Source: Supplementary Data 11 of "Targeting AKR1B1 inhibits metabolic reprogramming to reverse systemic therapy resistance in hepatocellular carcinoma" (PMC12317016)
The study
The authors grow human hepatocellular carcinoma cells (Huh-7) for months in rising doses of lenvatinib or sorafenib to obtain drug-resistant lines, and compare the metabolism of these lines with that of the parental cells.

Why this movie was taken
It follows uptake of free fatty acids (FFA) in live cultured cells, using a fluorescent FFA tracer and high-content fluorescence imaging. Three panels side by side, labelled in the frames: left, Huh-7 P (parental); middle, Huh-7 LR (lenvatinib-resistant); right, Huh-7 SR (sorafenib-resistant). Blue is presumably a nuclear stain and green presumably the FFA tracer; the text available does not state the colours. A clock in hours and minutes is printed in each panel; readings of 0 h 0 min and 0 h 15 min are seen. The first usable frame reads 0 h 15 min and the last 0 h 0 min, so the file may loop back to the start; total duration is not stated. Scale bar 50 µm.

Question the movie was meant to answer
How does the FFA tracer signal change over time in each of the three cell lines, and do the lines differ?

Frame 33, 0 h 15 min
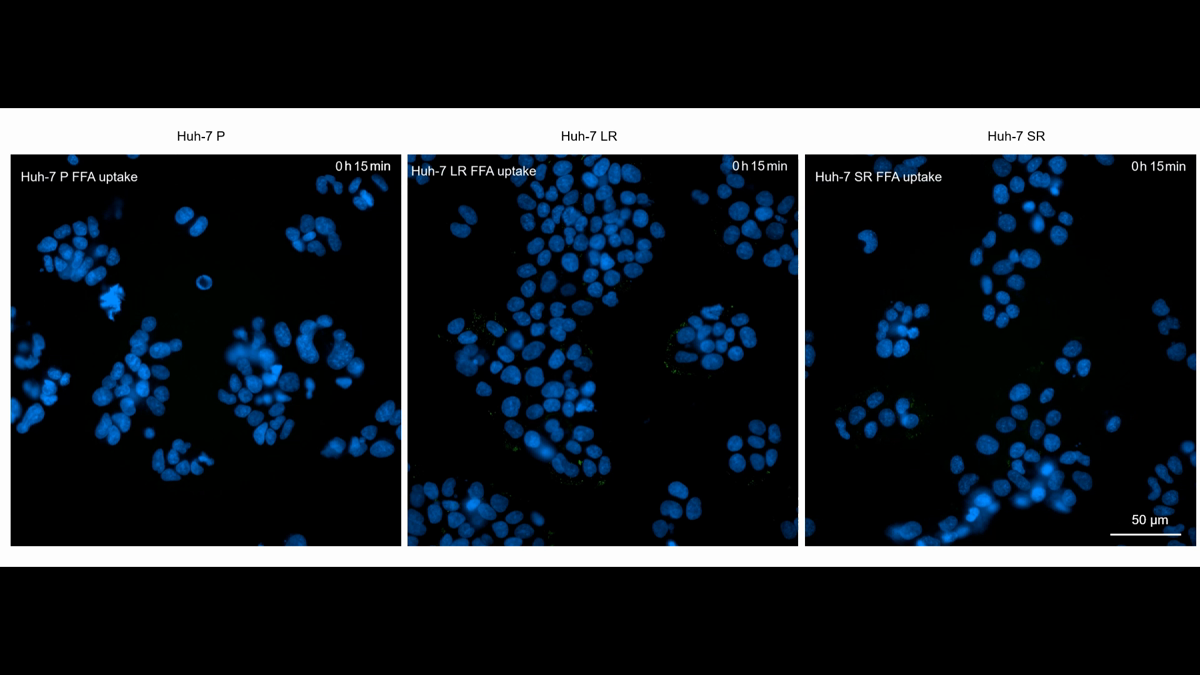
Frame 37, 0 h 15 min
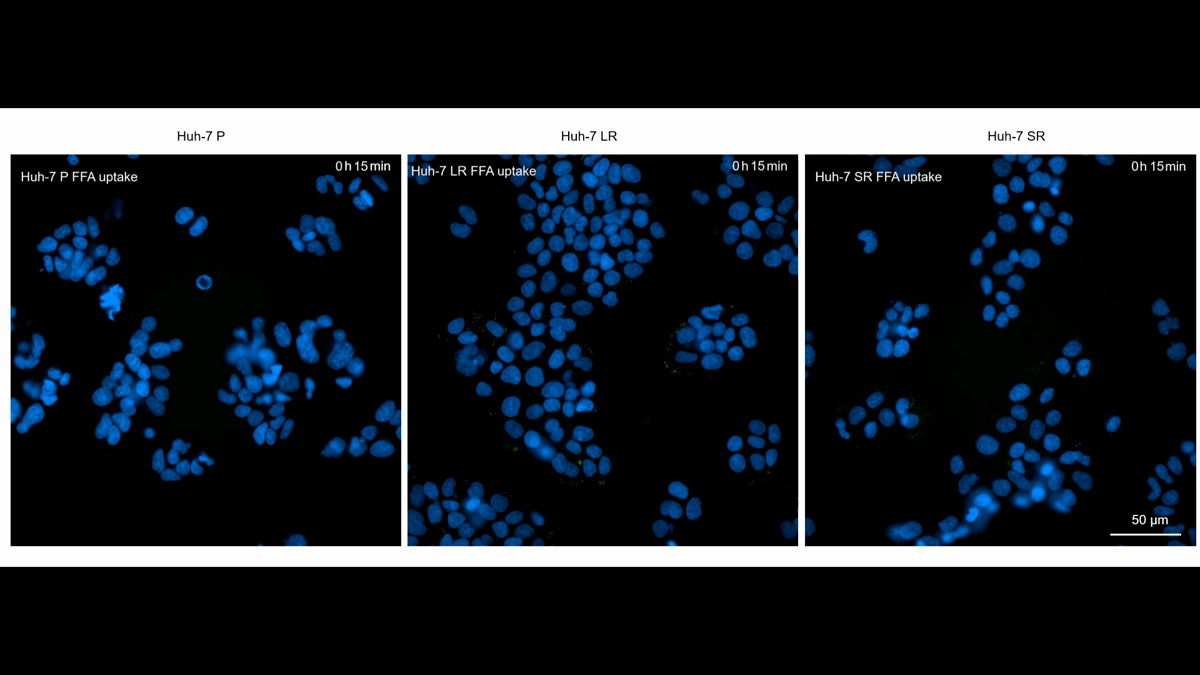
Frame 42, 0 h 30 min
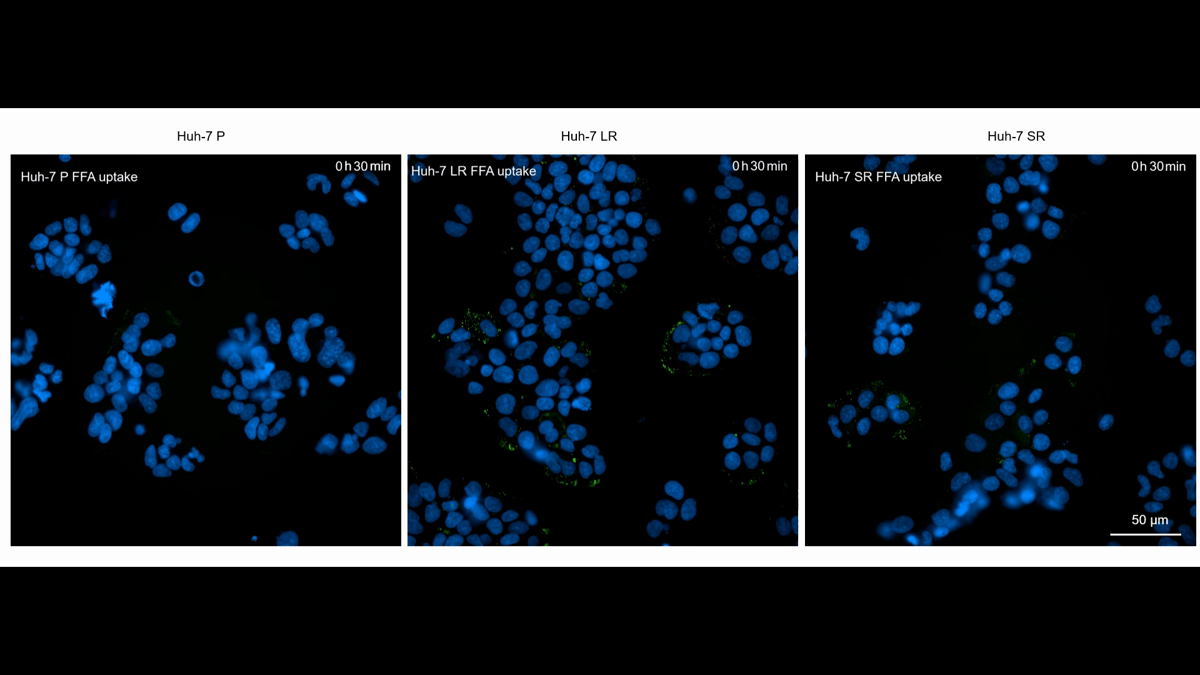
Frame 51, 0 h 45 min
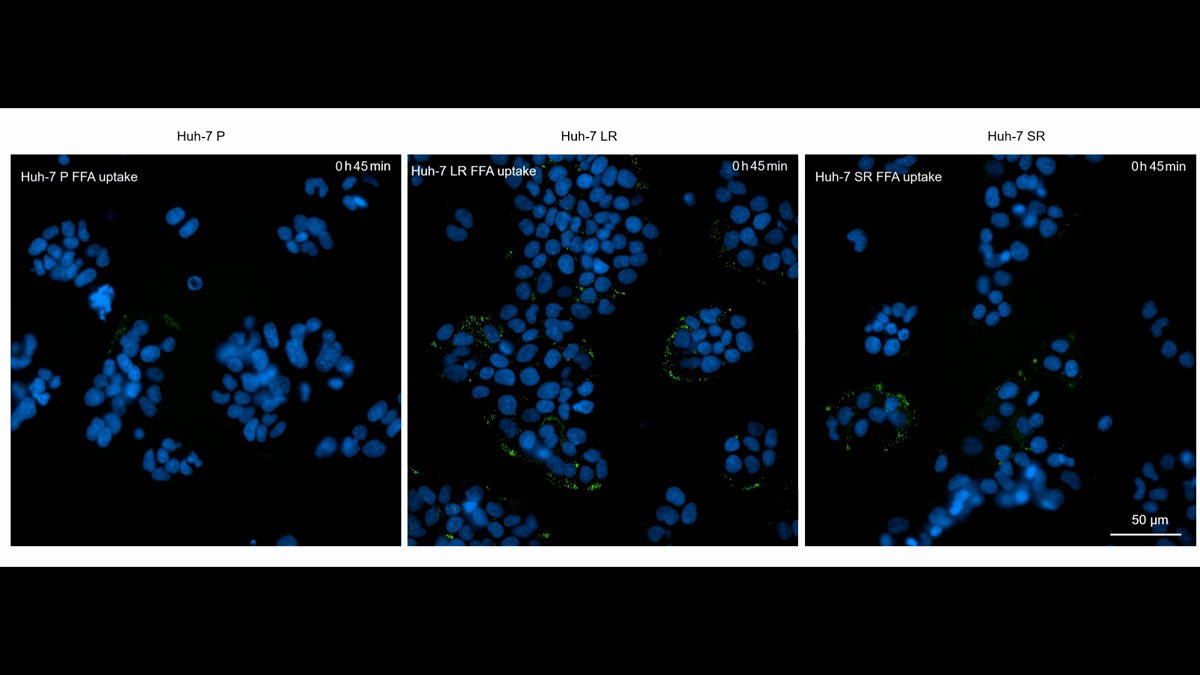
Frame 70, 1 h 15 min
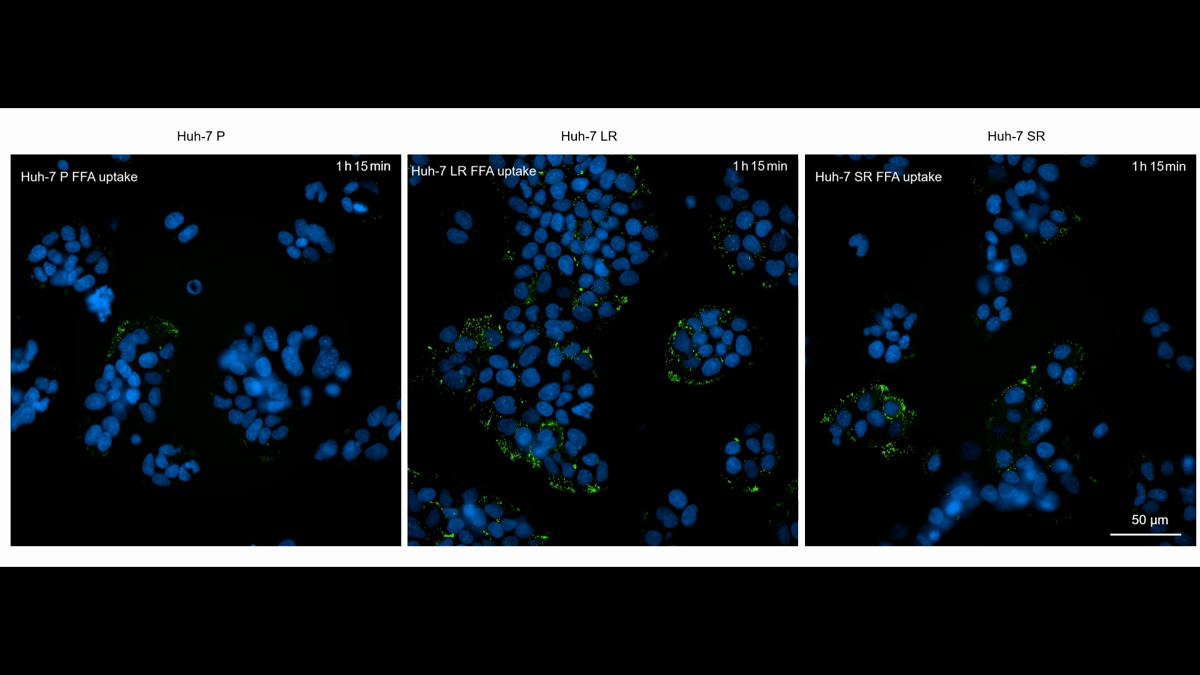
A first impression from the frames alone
A sorafenib-resistant island bunches into a thick cord soon after the start, then re-spreads as it becomes labelled. Seen: at 0 h the nuclei of the lower SR island are mostly separate. From 0 h 15 min to about 1 h 15 min many form a bright, blurred, crowded diagonal cord. It dims and disperses over roughly 1 h 30 min to 4 h, while the island becomes a fan with hazy cytoplasm and puncta. Tracer is scarce in the cord and appears in the spreading part. Inference: a transient contraction, perhaps after tracer or medium addition or cooling, could hide membrane and delay uptake. Some of the SR line's late, sustained gain would then be a spreading effect rather than metabolic rate. The notes describe the later haze but not this contraction and re-spreading.

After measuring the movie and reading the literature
Cell heap present from start later thins out
A clump of drug-resistant liver cancer cells said to bunch up after the movie starts was already heaped in the first image; flat neighbours took up the fatty-acid tracer first, and the heap showed tracer only as it thinned.

What could not be tested comes first. The movie has no membrane, phase or z channel, no vehicle control and no replicate field, and the paper's own figure of this assay, Supplementary Fig. 18, could not be opened. Cell area is therefore judged from nuclei only.

The first reader proposed that a sorafenib-resistant island contracts into a cord after the start and then re-spreads, so that spreading, not metabolism, explains part of its tracer gain. The heap is real but already there at 0 h. After correcting about 22 pixels of stage drift, distances between nuclei stay at 0.98-1.05 of the start to 75 min, with 13 falling to 9 of 13 flat and 13 falling to 9 of 15 basal nuclei followed. The same measure detects a neighbouring island shrinking to 0.83. The limit is that only 5 heap-bright nuclei could be segmented.

Several measurements favour the first reader. The heap blurs further to 75 min (contrast 0.174 to 0.128) with flat neighbours unchanged. Flat nuclei move 4-5% apart at 30-45 min. Tracer puncta in the heap lag: 9% of the final value at 2 h against 23% in flat cells. Across the SR panel, neighbouring nuclei come closer (0.91 at 2 h) while LR and P do not, although only 2 of 6 SR islands shrink by 10% at 1 h, against 1 of 6 P and 0 of 5 LR.

These do not rescue the explanation. Label appears at 4 of 13 flat nuclei by 45 min, 9 by 60 and 12 by 120, before the heap thins, and those nuclei then draw together (0.82 at 3 h, 9 nuclei) while tracer keeps rising. One SR island stays compact and gains tracer more than sixfold; another re-expands and gains little. The heap region supplies about 12% of the panel's gain after 2 h, so any effect of its thinning on the SR curve is small, though not zero.

The simplest reading is a pre-existing heap that settles, partly leaves the view and fades with its dye. That the blur is height is inferred. Why heaped cells label late is untested: out of plane, less exposed and slower are all open.

The paper reports only higher uptake in resistant lines and discusses neither heaps nor island shape. The nearest paper opened measures fatty acid uptake in Huh7 with density checked; light-induced mechanical change is known, but as relaxation in fibroblasts. What remains is a description of one heap, useful only as a caution when measuring uptake.

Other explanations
1) Contraction of this island after tracer addition, then re-spreading that drives label: against, heap at 0 h, distances 0.98-1.05 to 75 min, then compaction of the flat part. For, slight heap thickening and late heap label. Basal re-spreading after 75 min is untested (0.93±0.13 at 3 h, 7 of 15). 0.08.
2) Early tightening of some islands by handling, cooling or light: for, SR 2 of 6 islands, and over the whole SR panel initially neighbouring nuclei reach 0.920±0.030 at 90 min and 0.906±0.037 at 120 min, then 1.21±0.10 at 7 h, against P 0.997 and 0.989 and LR 1.055 and 1.056. Against, the late SR value rests on 20 pairs and LR and P also rise late (1.16, 1.08), which neighbour exchange alone gives; the named island is not among the early shrinkers; light relaxed rather than contracted fibroblasts in PMC4686977. Contributes: 0.3. It does not set tracer gain: the top SR island stays compact (hull 0.64-0.82 from 2 h, threshold-based, biased by fading) while tracer rises from 0.85 to 5.66; the left island re-expands from 0.77 (3 h) to 0.97 (6 h) while tracer goes from 1.54 to 2.34.
3) Focus change of the whole field: flat neighbours' contrast 0.160 to 0.156 while the heap drops; 0.05.
4) Stage drift read as bunching: drift is real and brings new cells in at edges, so it may have helped the impression; after correction the heap remains. 0.25 as a contributor.

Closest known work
PMC10571733 (opened): fatty acid uptake in Huh7 and HepG2 by Oil Red O, with cell area or density assessed and images shown to validate equal density. Same: hepatoma uptake and attention to density. Differs: endpoint, no time-lapse, no heaps.
PMC4686977 (opened): fibroblasts lose contractile force under fluorescence light, with shape change 15-30 min later. Same: imaging disturbs mechanics. Differs: relaxation, single cells, no lipid.
PMC8718804 (opened): blue light alters PC3 motility. PMC11468280 (opened): Hoechst live imaging, phototoxicity and bleaching.
PMC12317016 (opened): the source.
Left as new: only a description of one heap with late label; no mechanism.

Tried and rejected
Panel median nearest-neighbour distance: too blunt. Threshold hull of flat-part nuclei: falls to 0.44 mainly because dim nuclei drop out. Closed tracer footprint (4,752 px at 1 h, 10,184 at 4 h): growth is compatible with spreading but equally with already present cells becoming visible, and its box includes neighbours; cannot decide. Green-minus-blue in the heap: suppressed by blurred blue, so replaced by puncta, which kept the lag. My first report said flat cells carry tracer from 15-30 min: that holds for traces in the region (green excess 0.11 and 0.57), but by nucleus it is 0 of 13 at 30 min. The GIF could not be opened.

